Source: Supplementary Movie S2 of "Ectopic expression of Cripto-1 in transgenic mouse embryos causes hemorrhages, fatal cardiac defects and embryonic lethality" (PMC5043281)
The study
The authors made mice (RCLG) in which Cre recombinase removes a floxed red fluorescent protein (mRFP) and stop cassette, switching on human Cripto-1 together with luciferase. Crossing them to EIIa-Cre mice, which express Cre from the early embryo, turns Cripto-1 on widely. The authors then examine how these embryos and their hearts develop.

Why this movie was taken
It is one of a series comparing hearts from control and mutant embryos at successive ages, here embryonic day 13.5 (E13.5). Hearts taken from the embryos were filmed in vitro by time-lapse video microscopy (Nikon AZ-100; the legend calls it DIC). Left: control heart (EIIa-Cre only). Right: mutant heart (RCLG/EIIa-Cre). The two lie side by side in one field on a dark background. No fluorescent marker is described for the movie; it is an ordinary light image in colour. Frame interval, playback speed and scale are not given, and no clock or scale bar is visible.

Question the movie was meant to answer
What contractile activity, if any, does each heart show at this age, and how do the two compare?

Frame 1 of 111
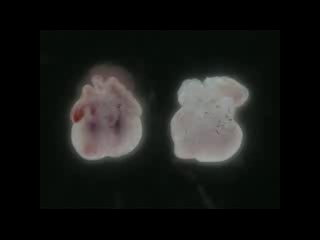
An E13.5 mouse heart is a small four-chambered pump: two atria feed two ventricles, which are normally nearly or fully separated by a septum, with the outflow vessels at the base. Its beat is myogenic. Sinoatrial pacemaker cells depolarise spontaneously, excitation crosses the atria, pauses at the atrioventricular junction and spreads through the ventricles, where calcium release drives sarcomere shortening. An explanted heart can therefore keep beating without nerves or circulation. Cripto-1 is a membrane-anchored Nodal co-receptor; in other work it is needed early for cardiac specification and then declines, so this comparison asks whether hearts with forced, widespread expression can still contract.

The control heart has compact atria seated on two rounded ventricles, with a shallow apical notch probably marking the interventricular groove. Haemoglobin reveals blood pooled in one atrium and deep in both ventricular regions, and a diffuse haze near the outflow end may be escaping blood. The mutant heart is pale, with little visible blood, and its lobed atrial end is set off by a waist from a broad, less clearly divided ventricular mass. Poor filling, abnormal circulation or washout during dissection could explain the pallor. One frame cannot show whether either heart is beating.

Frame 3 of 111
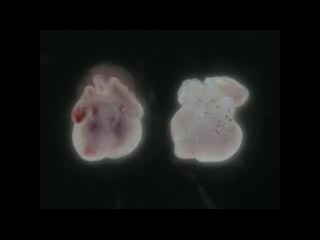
The control heart is contractile: its tissue deforms over these frames, probably as the ventricles relax out of a beat. The heart lengthens slightly from base to apex while the ventricles narrow a little. The narrow dark streak on one ventricle, which could be squeezed blood or a surface crease, softens into a broader shadow, as expected if myocytes are pumping calcium back into the sarcoplasmic reticulum and out of the cell, letting the wall slacken. The blood-filled atrium is drawn slightly inward, and the opposite atrial margin bulges a little, but the ventricles could be pulling on the atria, so this does not establish separate atrial contraction. Passive rocking alone would not readily explain the change in shape.

The mutant heart keeps the same outline and internal shading, so the movement is not drift of the whole field. That could mean arrest, a pause between slow beats or contraction too weak to see; three frames cannot decide, nor give a rate.

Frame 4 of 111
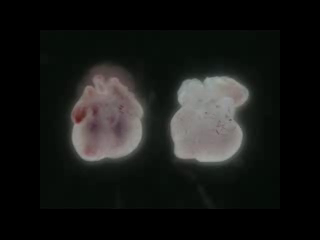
The control heart's ventricles have stopped moving, while the atrium opposite the blood-filled one makes a small movement of its own. Its surface marks and margin draw slightly inward and toward the ventricles, by well under one percent of heart width, but the ventricular margins, apical notch, dark streak and outflow vessels hold their places. The ventricles have probably finished relaxing, with cytosolic calcium low and few cross-bridges cycling. The atrial shift could be the start of the next beat, since atrial myocytes shortening would pull that chamber toward the atrioventricular junction before the ventricles are excited. It is so small that atrial recoil from the last beat cannot be excluded. The blood pools keep their positions and extent, so there is no visible sign of blood passing between chambers.

The mutant heart is again unchanged. Because the control ventricles are also still here, this interval adds little to the case for arrest.

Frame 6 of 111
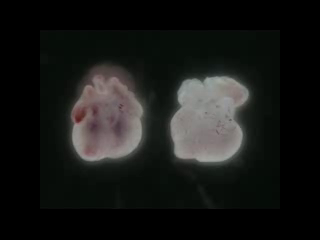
The control heart probably passes through a beat whose peak is not seen. The atrium opposite the blood-filled one, which had drawn toward the ventricles, now sits slightly toward the base, with its dark surface marks sharpened, and the blood-filled atrium's upper tip rises a little. The ventricular outline and apex barely move, but the dark streak has crept the same way as the atrial marks. This posture closely resembles frame 2, when the ventricles had almost finished relaxing from the first contraction. The likeliest reading is that the ventricles shortened and largely relaxed between the two captured images (frame 5 only repeats frame 4), leaving the last stage of recoil in view.

A small atrial twitch without a ventricular response would be an alternative, but it would not readily explain the matching movement of the streak. The blood pools barely change.

The mutant heart shows no matching movement in either its atrial lobes or its ventricular mass.

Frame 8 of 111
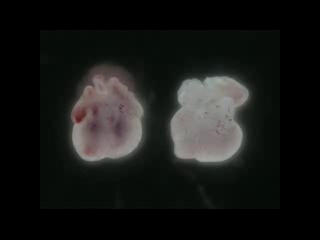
The control heart is completing its relaxation. The atrium opposite the blood-filled one eases outward and slightly toward the apex, carrying its dark surface marks with it, the blood-filled atrium's upper tip settles, and the dark streak on the ventricle drifts back the same way. These are the directions of movement seen between frames 2 and 3, as the heart slackened after its first contraction, which supports the idea that a beat has just ended rather than that an atrial impulse failed to reach the ventricles. Myocytes clearing the last of their calcium, together with elastic recoil, would carry the walls back to their resting shape.

The ventricular margins and apical notch hold their places, and the blood pools show no change large enough to indicate filling. No ventricular shortening is seen directly in this step, so the unseen beat remains an inference.

The mutant heart remains motionless in both atrial and ventricular regions.

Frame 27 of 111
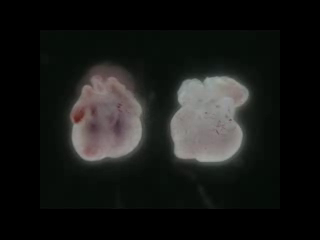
The control heart is beating rhythmically, and its ventricles take part. The dark streak on one ventricle is narrow near frames 12 and 18 and partly narrowed at 27, and each time the apex moves toward the base, by roughly one percent of heart length, while the outflow vessels swing sideways. Between these frames the streak broadens and the apex drops as the muscle slackens. This return of the same shape fits repeated calcium-driven shortening and relaxation, probably paced by the sinoatrial region. At frame 25 the atrium opposite the blood-filled one draws very slightly toward the still-slack ventricles, so the atria may lead, but one small shift does not settle it. Each captured image is held for two or three frames, so the uneven spacing need not mean an uneven rhythm, and the period cannot become a heart rate.

The blood pools persist across beats, so contraction deforms the chambers without visibly emptying them, as might be expected in an explant with little or no inflow.

The mutant heart stays still through several control beats, making a brief pause less likely. Very slow or weak beating remains possible, and stillness alone cannot distinguish failed pacemaking, uncoupled excitation, defective sarcomeres or tissue already damaged or dead.

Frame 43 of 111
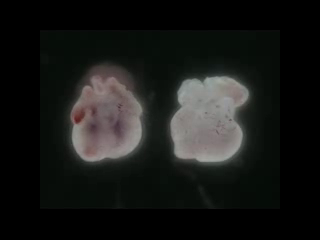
The control heart is still beating with no visible weakening. Its ventricles are shortened near frames 34 and 41, with the apex drawn toward the base and the streak narrow, and by the current frame the apex has dropped and the streak has partly broadened again. Together with the contraction at 27, these beats fall seven frames apart, so the pace looks steady. Through the slack phase, from 36 to 38, the ventricles are still spreading as the atrium opposite the blood-filled one moves back outward and its margin regains its scallops. That margin is then smooth and drawn in when the ventricles shorten. Since both chambers move together, the scalloped margin is best read as a resting shape that returns on relaxation, not as atrial contraction. These frames therefore do not show which chamber leads, although regular ventricular beats give no sign of failed atrioventricular conduction.

The apical blood patch looks slightly paler than at frame 27, in both slack and contracted states. Repeated beats may be redistributing a little blood, but the difference is small.

The mutant heart keeps its shape in every phase sampled. Sustained absence of visible contraction in both atria and ventricles argues against conduction block at the atrioventricular junction alone, which could leave the atria beating.

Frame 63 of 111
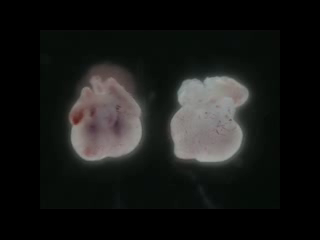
The control heart keeps its coordinated beat, with no clear loss of rhythm or strength, and one beat in this stretch shows the atrium leading. At frame 48 the atrium opposite the blood-filled one has drawn inward and toward the ventricles by about one percent of heart width, while the ventricles have hardly begun to shorten; by frame 50 they are partly contracted and probably already relaxing. This fits atrial myocytes shortening first and the impulse being held briefly at the atrioventricular junction, as in other embryonic hearts (PMC5715694). The ventricles are slack at 53, contracted at 55–57, slack again at 61 and contracted now, with the streak narrow and the apex drawn slightly toward the base.

As the ventricles shorten, the blood-filled atrium is carried outward without its blood pool clearly widening, and the opposite atrial margin is drawn in and smooths. The opposite shifts of the two atria suggest that ventricular contraction swings the base of the heart sideways, so they do not demonstrate atrial relaxation or filling. Blood remains in both atrium and ventricles.

The mutant heart's atrial and ventricular outlines and surface flecks stay fixed through these control cycles, strengthening the case for absent visible contraction without revealing its cause.

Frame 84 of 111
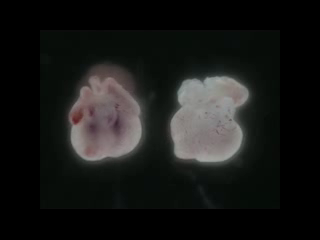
The control heart keeps its rhythm and coordination, with no visible sign of fatigue. The ventricles are shortening at frame 70 and relaxing by 72, and at 78 they are again only partly contracted, with the atrial marks displaced toward the base as they are just after a full contraction. Frame 78 is therefore probably the end of a beat whose peak fell between captured images, not the start of one. The ventricles slacken further by 80 and 82, then are fully contracted at 84 with a narrow streak and raised apex. Contraction fills less of the cycle than relaxation and rest, as expected if each impulse triggers a brief calcium rise that is promptly cleared.

Between 80 and 82 the atrium opposite the blood-filled one eases outward to its resting, scalloped shape as the ventricles lengthen, so no separate atrial contraction is caught before the beat at 84. Regular ventricular beats suggest that pacing and conduction persist, but the atrioventricular order is not resolved here. The blood pools remain, with no sign of net ejection.

The mutant heart's atrial lobes and ventricular mass again show no deformation. Its lack of visible beating has persisted, but whether excitation, coupling, contractile machinery or viability has failed remains open.

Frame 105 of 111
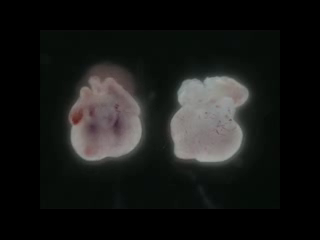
The control heart is still beating at a stable pace, with no sign of tiring. Its ventricles are contracted near frames 84, 91, 98 and 105, seven frames apart. The latest beat is asymmetric. After the contraction at 98 the streak broadens and the apex drops over two captured images, reaching slack at 102. At 104 the atrium opposite the blood-filled one draws inward and toward the ventricles while they are still slack, and by 105 the ventricles have shortened. This is the atrial-then-ventricular order expected when the impulse starts in the atria and is held at the atrioventricular junction, and it repeats the small atrial lead seen at frame 48. The rapid ventricular shortening fits near-synchronous excitation through gap junctions and abrupt calcium release, followed by slower calcium removal and cross-bridge detachment. The atrial and ventricular blood pools remain, so the beating produces no clear net emptying.

The mutant heart shows no deformation in its atria or ventricles. Embryonic ventricular muscle elsewhere can beat spontaneously, so loss of sinoatrial pacing alone is a less likely explanation. A wider failure of excitability, contractile machinery or viability is probable, but one explant cannot show whether it arose from Cripto-1's action on muscle, poor circulation or damage during dissection.

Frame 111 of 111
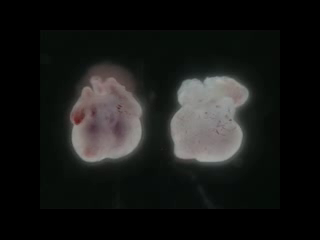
The control heart completes another full beat and has relaxed from it as the movie ends. Its ventricles slacken between frames 105 and 106, hold the same slack shape to 108, contract again at 109 with a narrow streak and raised apex, are mostly relaxed by 110 and slack at 111. The blood-filled atrium is carried outward with that contraction, and the opposite atrial margin is drawn in. The four-frame spacing does not show a faster heart: captured images are held for an irregular number of frames here, so frame counts stop being a fair measure of time. For the same reason, the one-image relaxation cannot be turned into a speed of calcium removal. No image catches the atrium moving ahead of this contraction, so it adds nothing about atrioventricular delay. What it does show is that excitation and contraction persist to the end at about the same strength as earlier.

The mutant heart shows no deformation in its atria or ventricles through this beat either. It has no visible contractile activity in any phase examined, although electrical activity or very weak twitching could go unseen. The movie shows the loss of beating, not its cause.

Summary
An E13.5 heart beats myogenically: pacemaker cells start an impulse, atria then ventricles are excited, and calcium release drives shortening. The control heart did this throughout frames 1–111. In each beat the ventricles shortened, raising the apex by about 1–2% of heart length, narrowing the dark streak and carrying the blood-filled atrium outward. Full or partial contractions are caught near frames 1, 12, 18, 27, 34, 41, 48–50, 55–57, 63, 70–72, 78, 84, 91, 98, 105 and 109.

Each captured image is held for one to three frames, giving about three images per beat, so some peaks fall between images. One probably falls between frames 5 and 6, which makes the early rhythm regular. The likeliest period is one beat per seven frames, although sampling this sparse cannot exclude a faster rhythm. Strength did not visibly decline. In a few beats (clearest at frames 48 and 104) the atrium opposite the blood-filled one drew toward the ventricles while they were still slack or barely shortening. Its scalloped margin is the resting shape. Blood stayed in the chambers, as expected with little inflow. The mutant heart's atria and ventricles kept their shape in every frame.

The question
The movie answers the contractile question clearly for these two hearts: the control beats rhythmically, with some evidence of atrial-then-ventricular order, and the mutant shows no visible contraction. Frames 102–106 show the sequence best: slack, atrium drawn in, ventricles contracted, relaxed. The mutant is unchanged across those phases and all others.

The answer is only partial for cause. The companion movies of E12.5, E14.5 and E15.5 hearts also show a still mutant heart beside a control that moves, so this pair is not isolated. Very weak twitching or electrical activity could be missed, and dissection damage or prior death remains possible. No rate can be given without frame timing.

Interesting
The silent mutant heart is about as large as the control (frame 1), and still mutant hearts in the E14.5 and E15.5 movies have recognisable chambers. A heart that never beat should leave the embryo without blood flow, as in Ncx1 mutants (PMC5607254), so this one probably beat before failing, although swelling could contribute. Moderate confidence. Filming hearts inside younger living embryos, then staining sections for proliferation, cell death and sarcomeres, would test this.

The companion E13.5 movie of a mutant made with a tamoxifen-inducible Cre shows the mutant heart twitching, less often than its control. Cripto-1 may therefore stop the beat only when it is switched on early or strongly enough, perhaps by disturbing cardiac maturation. Different expression levels or fresher tissue could also explain the difference. Low to moderate confidence. Inducing expression at successive ages, with Cripto-1 measured in each heart, would separate timing from dose.

The mutant's pale, lobed atria, waist and broad, weakly divided ventricular mass persist throughout. Cripto-1 may have disturbed chamber growth, septation or looping through Nodal-related signalling, but viewing angle or collapse could mimic this. Low to moderate confidence. Three-dimensional imaging of several littermates, with chamber markers and phospho-Smad2 staining, would help.

